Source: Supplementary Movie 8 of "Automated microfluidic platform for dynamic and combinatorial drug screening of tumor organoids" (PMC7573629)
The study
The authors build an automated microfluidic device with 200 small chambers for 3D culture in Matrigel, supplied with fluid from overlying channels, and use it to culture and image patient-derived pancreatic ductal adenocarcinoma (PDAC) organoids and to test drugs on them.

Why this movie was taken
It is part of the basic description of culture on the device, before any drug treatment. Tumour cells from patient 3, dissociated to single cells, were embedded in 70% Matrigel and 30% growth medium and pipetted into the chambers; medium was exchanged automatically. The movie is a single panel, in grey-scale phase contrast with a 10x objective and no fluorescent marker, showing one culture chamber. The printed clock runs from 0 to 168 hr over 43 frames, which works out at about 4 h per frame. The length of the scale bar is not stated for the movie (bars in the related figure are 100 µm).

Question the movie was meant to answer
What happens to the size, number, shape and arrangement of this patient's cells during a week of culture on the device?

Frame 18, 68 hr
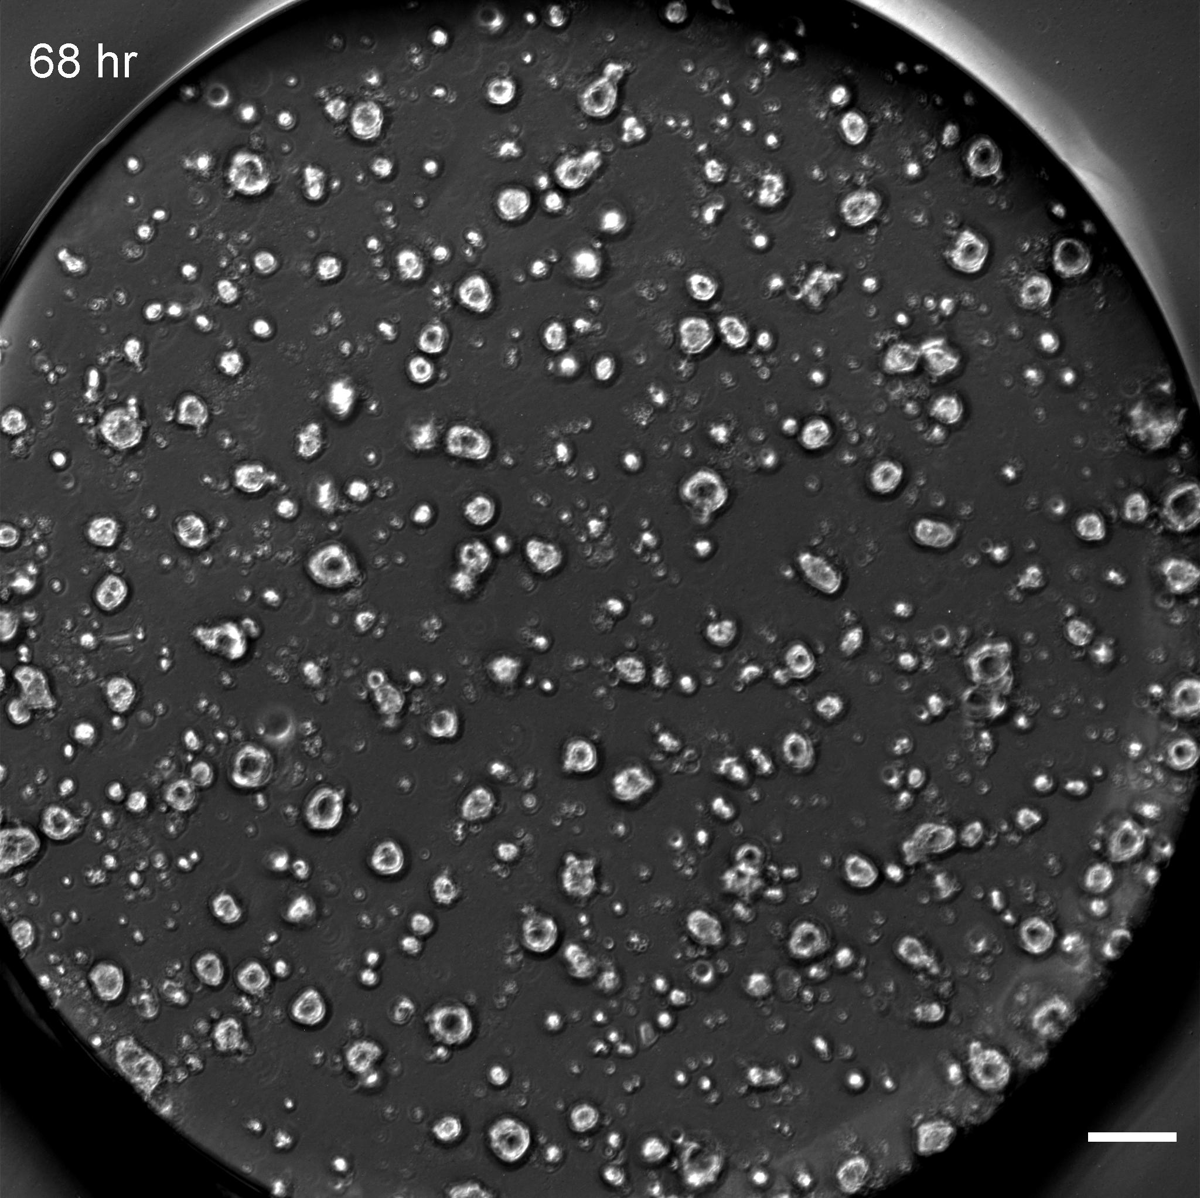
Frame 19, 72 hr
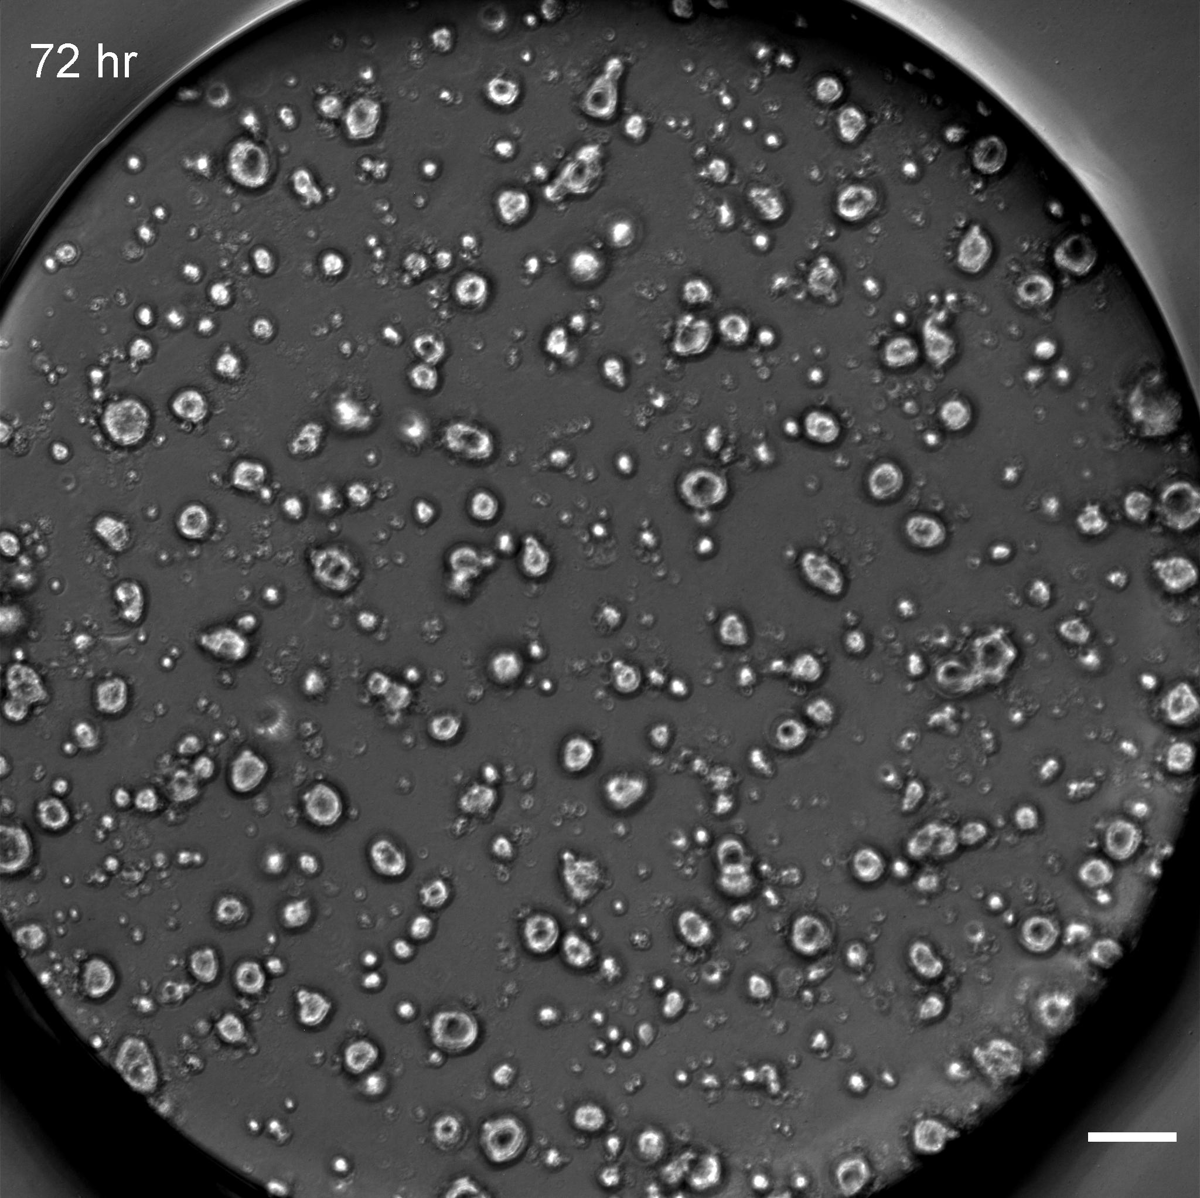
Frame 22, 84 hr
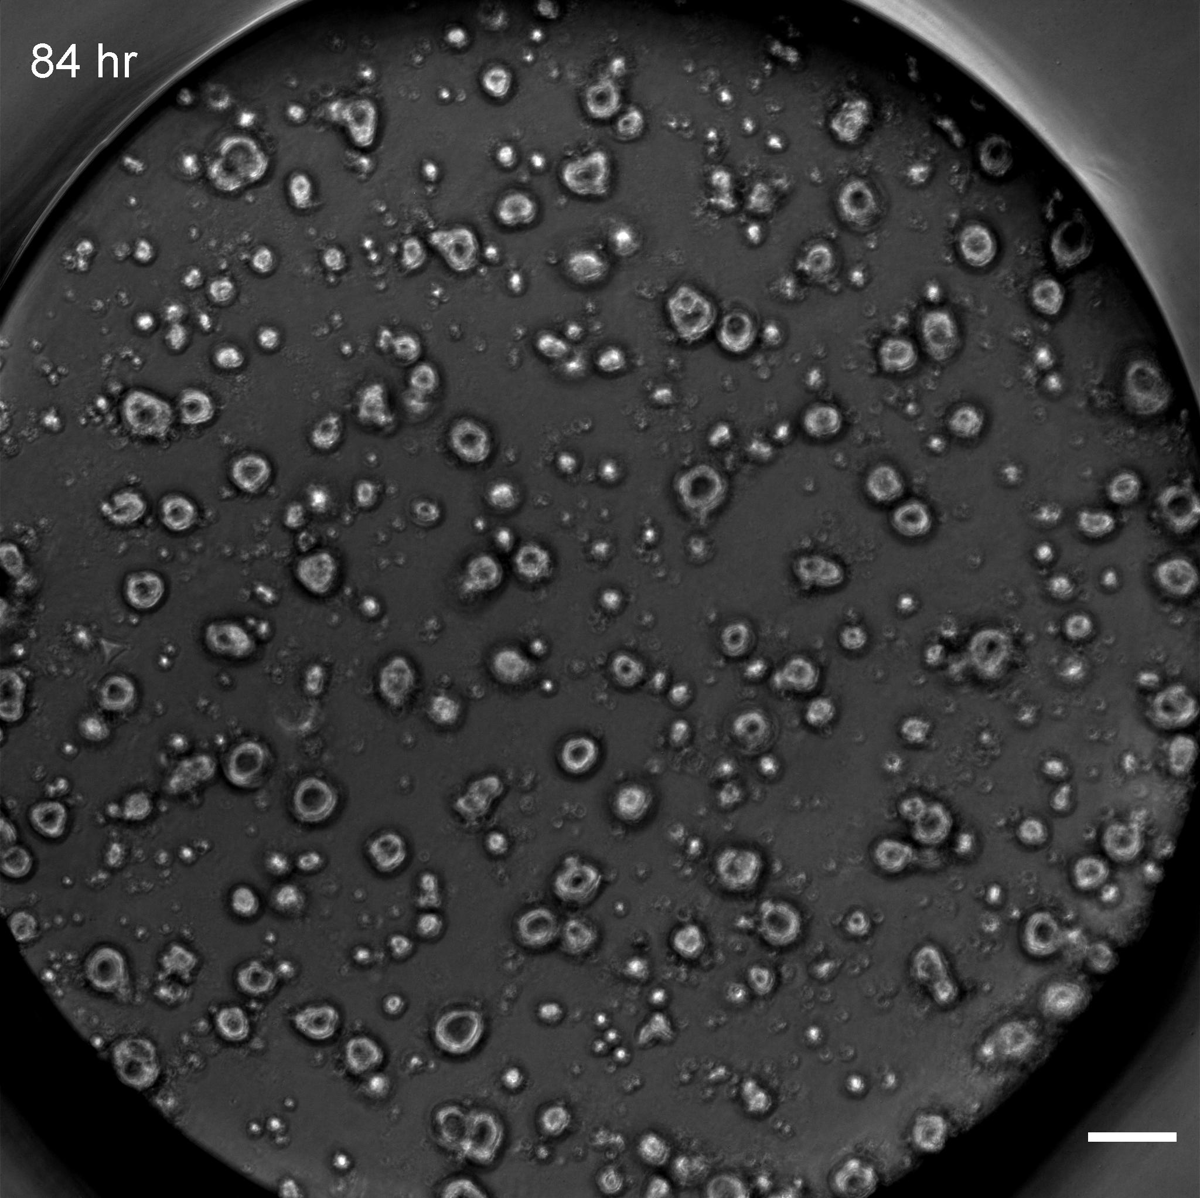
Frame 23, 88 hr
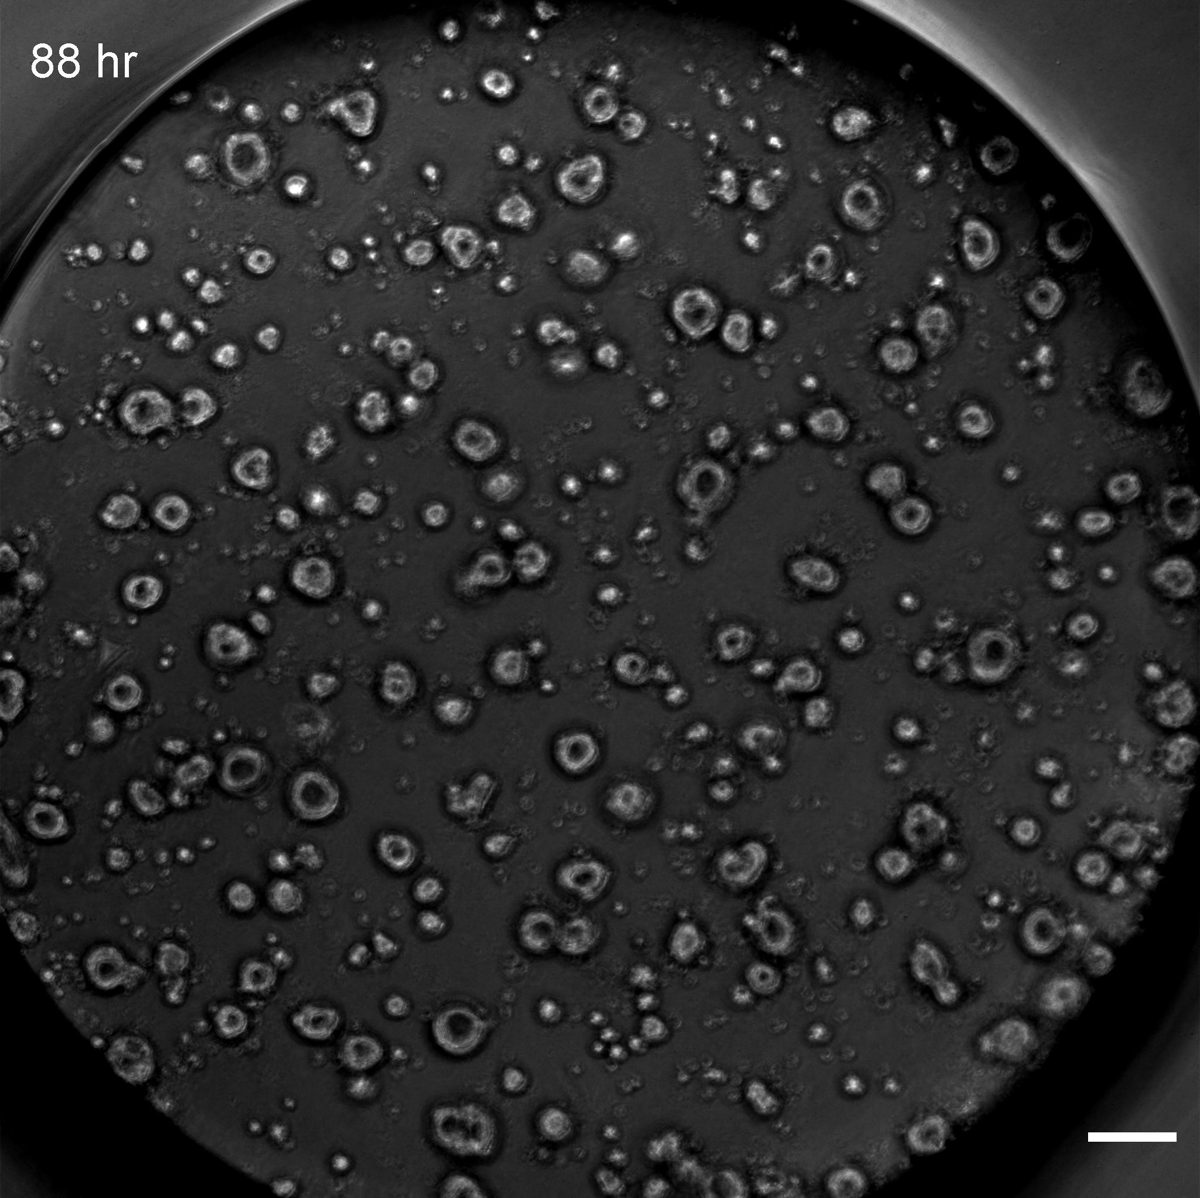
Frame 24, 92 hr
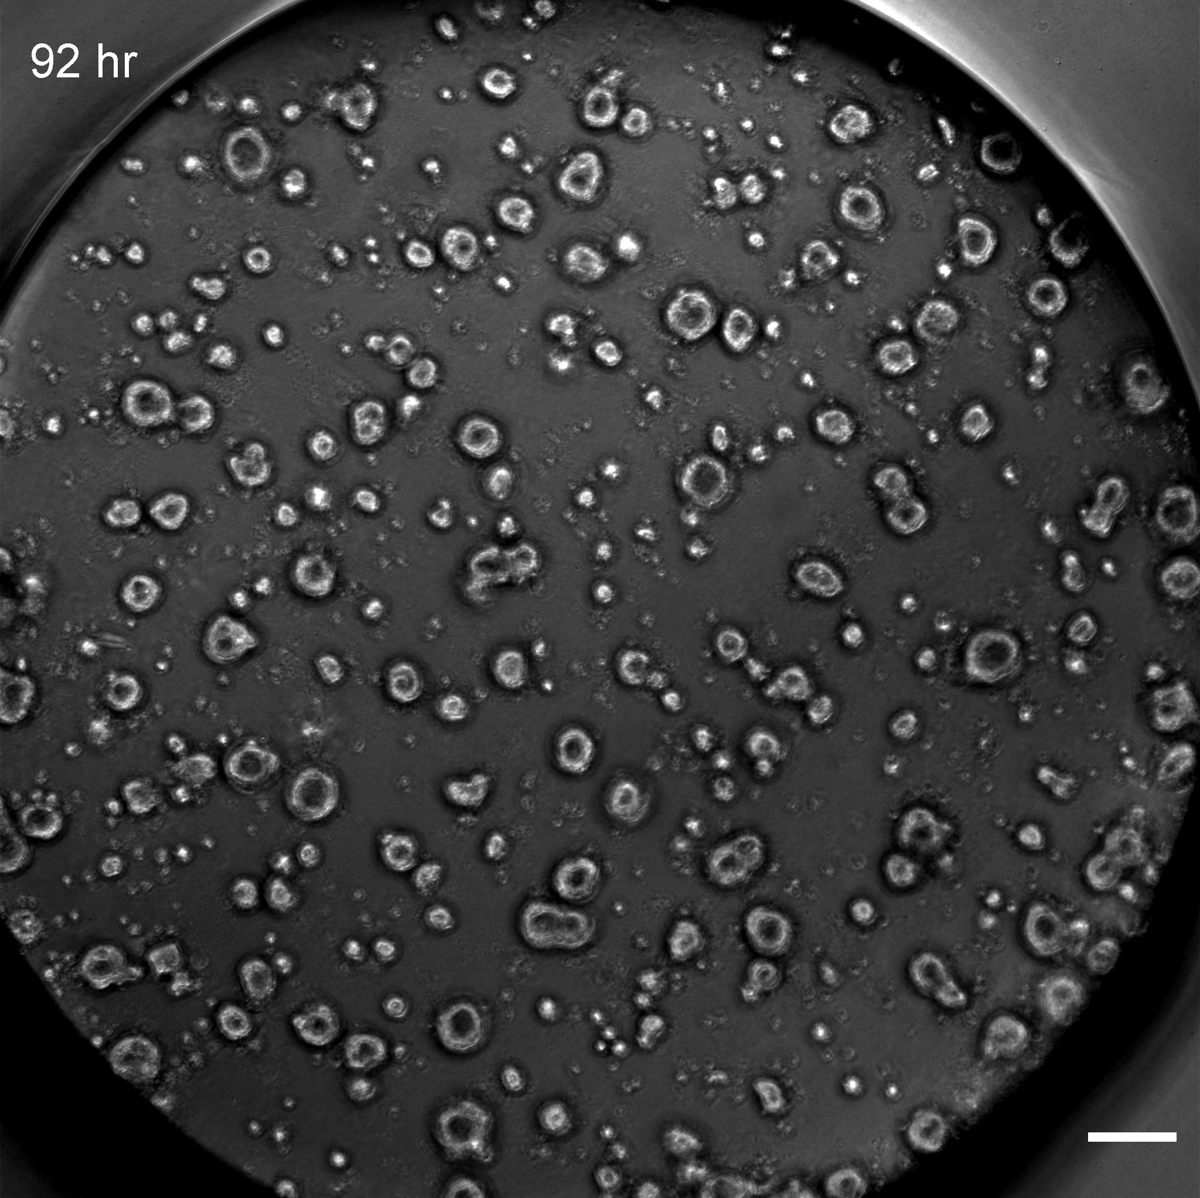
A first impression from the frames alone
Separated organoids approach each other across a gap, pause side by side, and only then fuse. Seen in frames: at 68-72 hr the members of both pairs are clearly apart. By about 80-84 hr their centre-to-centre spacing has dropped by roughly a third, judged by eye, and in each pair both members appear to shift inward. Spacing then changes little for about 12-20 hr before a shared outline forms (by 100 hr in the upper pair, 108 hr in the lower). Enlargement alone would close the gap at the edges but would not bring the centres together. Established: contractile epithelial structures can pull on and align collagen-rich or basement-membrane gels and so influence neighbours at a distance. Inference: the pairs may pull on each other through strained Matrigel or migrate directionally, and fusion is then limited by a separate step such as removing basement membrane or changing polarity. Two adjacent pairs approaching at the same time could also reflect one local gel deformation. The existing notes cover contact and fusion but not this approach and docking delay.

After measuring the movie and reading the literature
Crawling tumour organoids meet by chance, sometimes fuse
In one chamber of one patient's culture, pancreatic tumour organoids crawl through a nearly still gel, and some end up side by side for hours before fusing, but tracking gives no sign that they are drawn to their neighbours, and many close pairs drift apart again.

Two pairs of pancreatic tumour organoids at the left of the chamber (2 of 2) behave as the first reader saw. From 68 h to 80-84 h the spacing between centres falls from 71 to 50 pixels in the upper pair and from 89 to 54 in the lower. Spacing then barely changes for about 20-24 h before each pair gains one outline. The frames are well registered, so the motion is real. Both members of each pair move inward, but not in step: the upper right organoid moves 16 pixels in, then most of the way back.

What was proposed as the cause is not supported. Organoids of this patient are motile: a typical one shifts 12 pixels in 16 h, and the lower pair's 23-32 pixels are large but occur elsewhere. If neighbours attracted each other, steps should lean toward them. They do not at any gap from 8 to 180 pixels. At gaps of 30-60 pixels, 10.5% of 611 pair-windows close strongly, against 9.6% with randomised directions; an added pull gives 19%, so the test could have seen one. Pairs reaching contact also match chance, 33 against 30, but this test is weak because its own positive control stayed within the chance range. The focal pairs stand out because they were chosen for fusing.

Debris in the gel serves as markers. Thirteen reliable specks around the pairs mostly moved 1-7 pixels in 16 h, so a shared gel deformation is very unlikely. Debris right beside organoids moves more, so a weak pull in a few pairs is not excluded.

The pause is real in the image but less secure as biology. Of 14 fusing pairs, 12 spent at least 12 h near each other first, by a loose criterion. Yet 17 pairs that came equally close separated again, against 8 fused, 5 still together and 32 lost by the tracker. Near contact is therefore not a commitment, and part of the wait may be depth offset. In patients 1 and 2 one inspected pair each lies close for 75-100 h without fusing. What sets fusion (basement membrane, polarity, contractility) is untested here.

The source text, Fig. 2 and Supplementary Fig. 4 show growth and shape, not motion or fusion. Intestinal organoids are known to migrate, collide and fuse, with fusion blocked by a ROCK inhibitor, and early pancreatic tumour seeds to migrate randomly. What remains new is a count against chance in one chamber of human pancreatic tumour organoids.

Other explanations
A. Mutual pull through strained Matrigel, about 7%. For: both members have inward moves; debris 6-15 px from organoids moves more (median 8 px, n=65) than debris 30-60 px away (2 px, n=163), so local drag may exist, although template tracking next to organoids is less reliable. Against: no population excess of approach; inward moves are not in step; nearby debris mostly stays put.
B. Chemotaxis or directed migration between neighbours, about 8%. For: reported in another tumour line (PMC4607978); the lower pair's moves are large. Against: no bias toward neighbours at any gap. A rare directed subset is not excluded.
C. Shared local gel deformation or shrinkage, about 2%. Against: debris nearly still; fitted linear strain at most about 0.2% over 16 h (which includes some poor tracks).
D. Focus, depth or stage artefact, about 3% for the approach. The pause is less safe: a depth offset could make organoids look side by side before they truly touch.
E. Selection: pairs chosen because they fused must have approached. True, and part of the chance explanation.
F. Crawling along a chamber surface rather than inside the gel: cannot be told apart.
G. No special docked state, only near passes of which some fuse: not excluded. 17 near-contact pairs separated again against 8 that fused.

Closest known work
Nearest: PMC6514079 (opened, passages): chicken embryo intestinal organoids migrate in Matrigel at 10-20 µm/h, bump into each other through growth and movement and eventually fuse; a ROCK inhibitor does not abolish migration but prevents fusion. Same: migration, collision, separable fusion. Differs: species, tissue, faster motion (here about 1-2 µm/h); no docking time in the passages read.
PMC12294231 (opened, passages): early seeds of a pancreatic cancer line migrate randomly in hydrogels including Matrigel. Same tissue type and undirected motion; no fusion delay in the passages read.
PMC4607978 (opened, passages): tumour clusters move toward each other and merge, by chemotaxis. Differs: I find no directional bias.
PMC5338862 (opened, passages): aggregates coalesce through contractile cell cables. Differs: no cable seen here.
PMC9645660 (opened, passages): organoid tracking on pancreatic cancer images; no fusion result found.
PMC8358442 (search abstract only): solid ovarian spheroids coalesce, smooth ones are immotile.
Left as new: a count of approach against chance, and near-contact times, for human PDAC organoids in one chamber.

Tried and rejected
Drift check: no relevant drift. Enlargement without centre movement: rejected. Attraction: not found, with an injected pull detected by the pair-closing test. Contact count: uninformative as a positive test, its control gave 38 and 22, inside the null range. Regional gel convergence: rejected. Low-correlation debris tracks in a check were replaced by the stricter set in a check. A fixed docking time: not supported, 8-28 h by a loose gap criterion, and by a tighter one (gap below 14 px) from 4 to 16 h. My first draft gave 14-32 px of movement for all four organoids over 16 h; corrected, because the upper right organoid's net move over frames 17-22 was only 3 px. Tracks break at fusion, which removes some closing steps and biases slightly against finding attraction.

